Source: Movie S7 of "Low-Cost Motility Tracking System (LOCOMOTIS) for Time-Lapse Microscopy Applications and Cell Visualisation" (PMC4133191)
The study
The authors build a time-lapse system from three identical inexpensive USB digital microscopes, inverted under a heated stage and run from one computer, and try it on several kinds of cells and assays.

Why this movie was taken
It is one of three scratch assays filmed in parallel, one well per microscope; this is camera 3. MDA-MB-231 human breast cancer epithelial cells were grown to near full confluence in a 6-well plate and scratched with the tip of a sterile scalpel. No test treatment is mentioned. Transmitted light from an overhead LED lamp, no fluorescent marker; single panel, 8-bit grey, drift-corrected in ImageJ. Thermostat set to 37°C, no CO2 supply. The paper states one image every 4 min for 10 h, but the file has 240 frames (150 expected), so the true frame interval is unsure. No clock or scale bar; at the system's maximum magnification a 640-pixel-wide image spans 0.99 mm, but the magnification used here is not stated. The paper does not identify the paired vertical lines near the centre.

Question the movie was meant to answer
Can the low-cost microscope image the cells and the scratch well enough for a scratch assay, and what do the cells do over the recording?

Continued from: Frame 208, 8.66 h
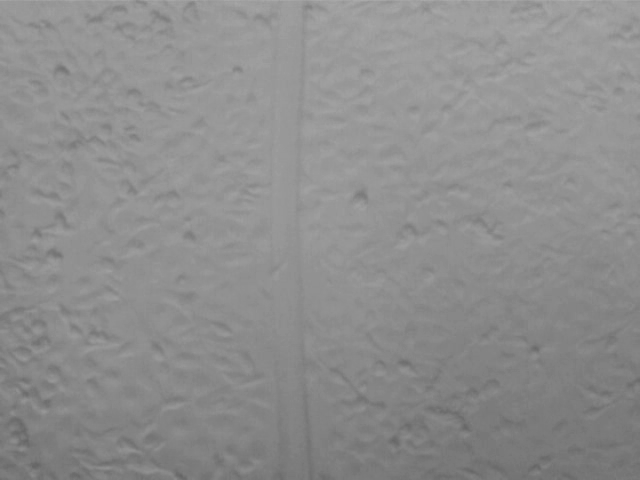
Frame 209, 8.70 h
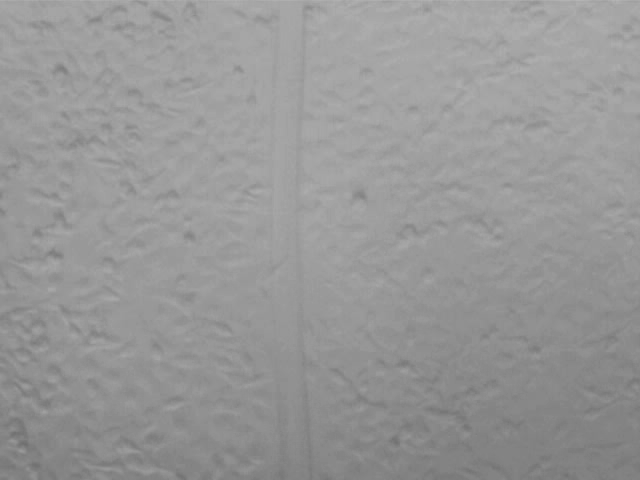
The cell at the left groove lip is still holding on. Its slanted spindle keeps one tip roughly halfway across the groove, where it has lain for the past half hour, with a faint tail trailing back toward the left sheet. It looks a little longer than it did two to three minutes ago, but the difference is no larger than earlier flickers of this faint tip, so no advance can be claimed. A tip that stays put this long suggests adhesions on or beyond the lip are holding while actin pushes little. The cell body has not visibly crossed.

Higher on the left border, a low, faint cell stands out as a small peak, probably drawn up by cortical contraction; one time step cannot show whether it will round. The right-border peak stays compact without extending a new process. Low in the right sheet, rounded cells and thin processes look fainter, but the brighter, flatter lighting prevents me from calling that re-spreading or retraction. Neither front gains measurably.

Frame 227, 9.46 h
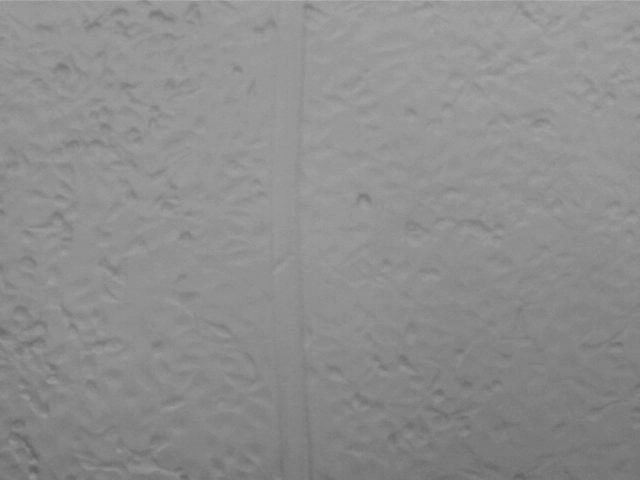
The cell at the left groove lip makes the clearest forward step of the recording. Its tip moves from about halfway to two-thirds of the way across by 9.2 h and close to the far lip by 9.4–9.5 h, while its faint trailing tail disappears and an oblique body lies across the groove. Front adhesions probably held while the rear released, the step earlier probes lacked. It has not emerged on the far side.

On the right border, a low cell beside the groove darkens from about 9.3 h, probably as it contracts at the lip.

In the lower left sheet, a hunched cell and a clump beneath it change first: by about 8.95 h they form a branched arch, then a side arm with a beaded column that persists. Blebbing probably makes the beads, though apoptosis is possible. Nearer the border, an elongated cell draws into a compact body by 9.1 h and stays so.

Low in the right sheet, the line of spindles breaks into short, separate bodies, supporting transient contacts. The right-border peak stays compact. Little bare plastic remains on either side, but the groove itself stays largely empty.

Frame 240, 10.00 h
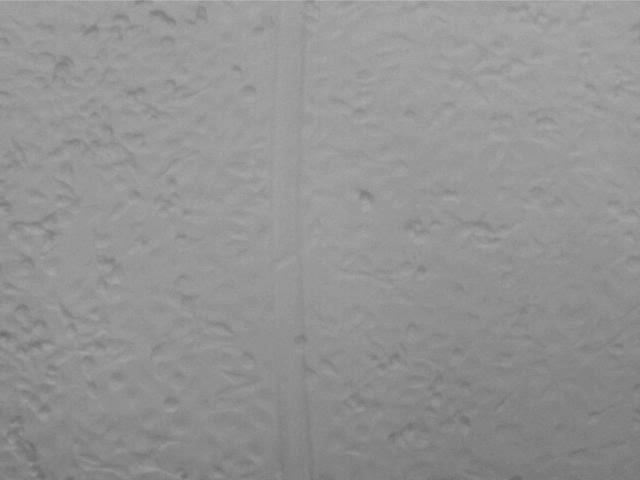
The cells end the recording with the bare plastic on both sides of the groove largely filled but the groove itself still nearly empty. The cell at the left lip now lies obliquely across almost the full width of the groove, holding that position for the last half hour without emerging opposite. On the right border, a low cell beside the groove becomes a distinct dark body by about 9.6 h and shifts onto the lip by about 9.9 h. It may have pulled itself onto the edge or simply contracted there.

Near the lower left border, a spindle shortens by 9.7 h and is round by 9.8 h, remaining so. Mitotic entry is possible, but stress or loosened adhesion would look similar. A spindle on the upper left border also rounds late. Conversely, mid-right-sheet cells form a long, thin, wavy strand toward the wound from about 9.7 h, probably by actin-driven extension, and the right-border peak tilts and lowers. The beaded column in the lower left sheet fades, weakening my apoptosis suggestion.

No complete crossing is visible: these cells advanced up to the groove over hours, and only single cells have begun to enter it.

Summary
MDA-MB-231 cells hold their neighbours loosely, so wound closure depends on individual cells extending actin-driven protrusions, gripping the plastic and pulling their rear in. At 0 h two ragged fronts, many of their cells rounded, face each other across a bare strip with a central groove. After about half an hour of re-attachment the fronts advance slowly and steadily beneath constant protrusion, retraction, rounding and re-spreading. The empty share of the plastic bordering the groove falls from about 63% at 0 h to 40% at 2.4 h, roughly 22% at 5 h and 12% at 10 h, so most of the filling happens in the first half. The upper-left bare patch is largely occupied by 2.4 h.

Meanwhile several smooth balls split into two bodies, near 0.5, 3.0, 3.3, 3.6, 5.15, 5.4 and 7.4 h, in both sheets and at the border, usually after half an hour to an hour of rounding. These are probable divisions. The groove stays nearly empty. One cell reaches over the left lip from about 6.1 h, keeps its tip about halfway across for over an hour, and lies across almost the whole width from about 9.5 h, without emerging on the far side.

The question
The movie answers it largely. The microscope resolves the wound, both fronts, and individual spreading, rounding and dividing cells, so a scratch assay is feasible; 0.00 and 2.38 h show this best. The cells fill most of the bare plastic up to the groove by 5.02 h but do not close the wound by 10.00 h. Fine contrast falls by nearly two thirds over the recording, so late front positions and cell fates are approximate. Camera 2 loses contrast similarly while camera 1 keeps it, so the fading is not inherent to the method. Without a scale bar or certain frame interval, absolute speeds cannot be given. One untreated well without nuclear labels cannot separate migration, spreading and proliferation.

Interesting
1. Cells fill the flat plastic but almost stop at the groove, and the grooves in the other two wells also look nearly empty. The groove probably hinders adhesion or movement. In other work, grooves steer Schwann cells along their length (PMC3176770). Confidence is moderate: camera 1 also leaves flat plastic uncovered, so the groove is not the only limit. Compare scalpel scratches with removable-insert gaps on the same plastic, and profile the groove.

2. Rounding and blebbing often reverse: the beaded left-border arch became a spindle by about 5.5 h. This could be contractile stress, perhaps from pH drift, rather than death. I am fairly confident of the reversal but not of its cause. Film with and without CO2 or HEPES, adding a caspase reporter and a myosin inhibitor.

3. Division goes on throughout and probably helps to fill the gap. I am fairly confident of the symmetric splits at 3.0, 3.3 and 3.6 h; one left-sheet ball instead stayed round for over two hours before breaking into lobes near 6.0 h, which may be a faulty mitosis. Label histone H2B to follow chromosomes, and block proliferation to measure its contribution.

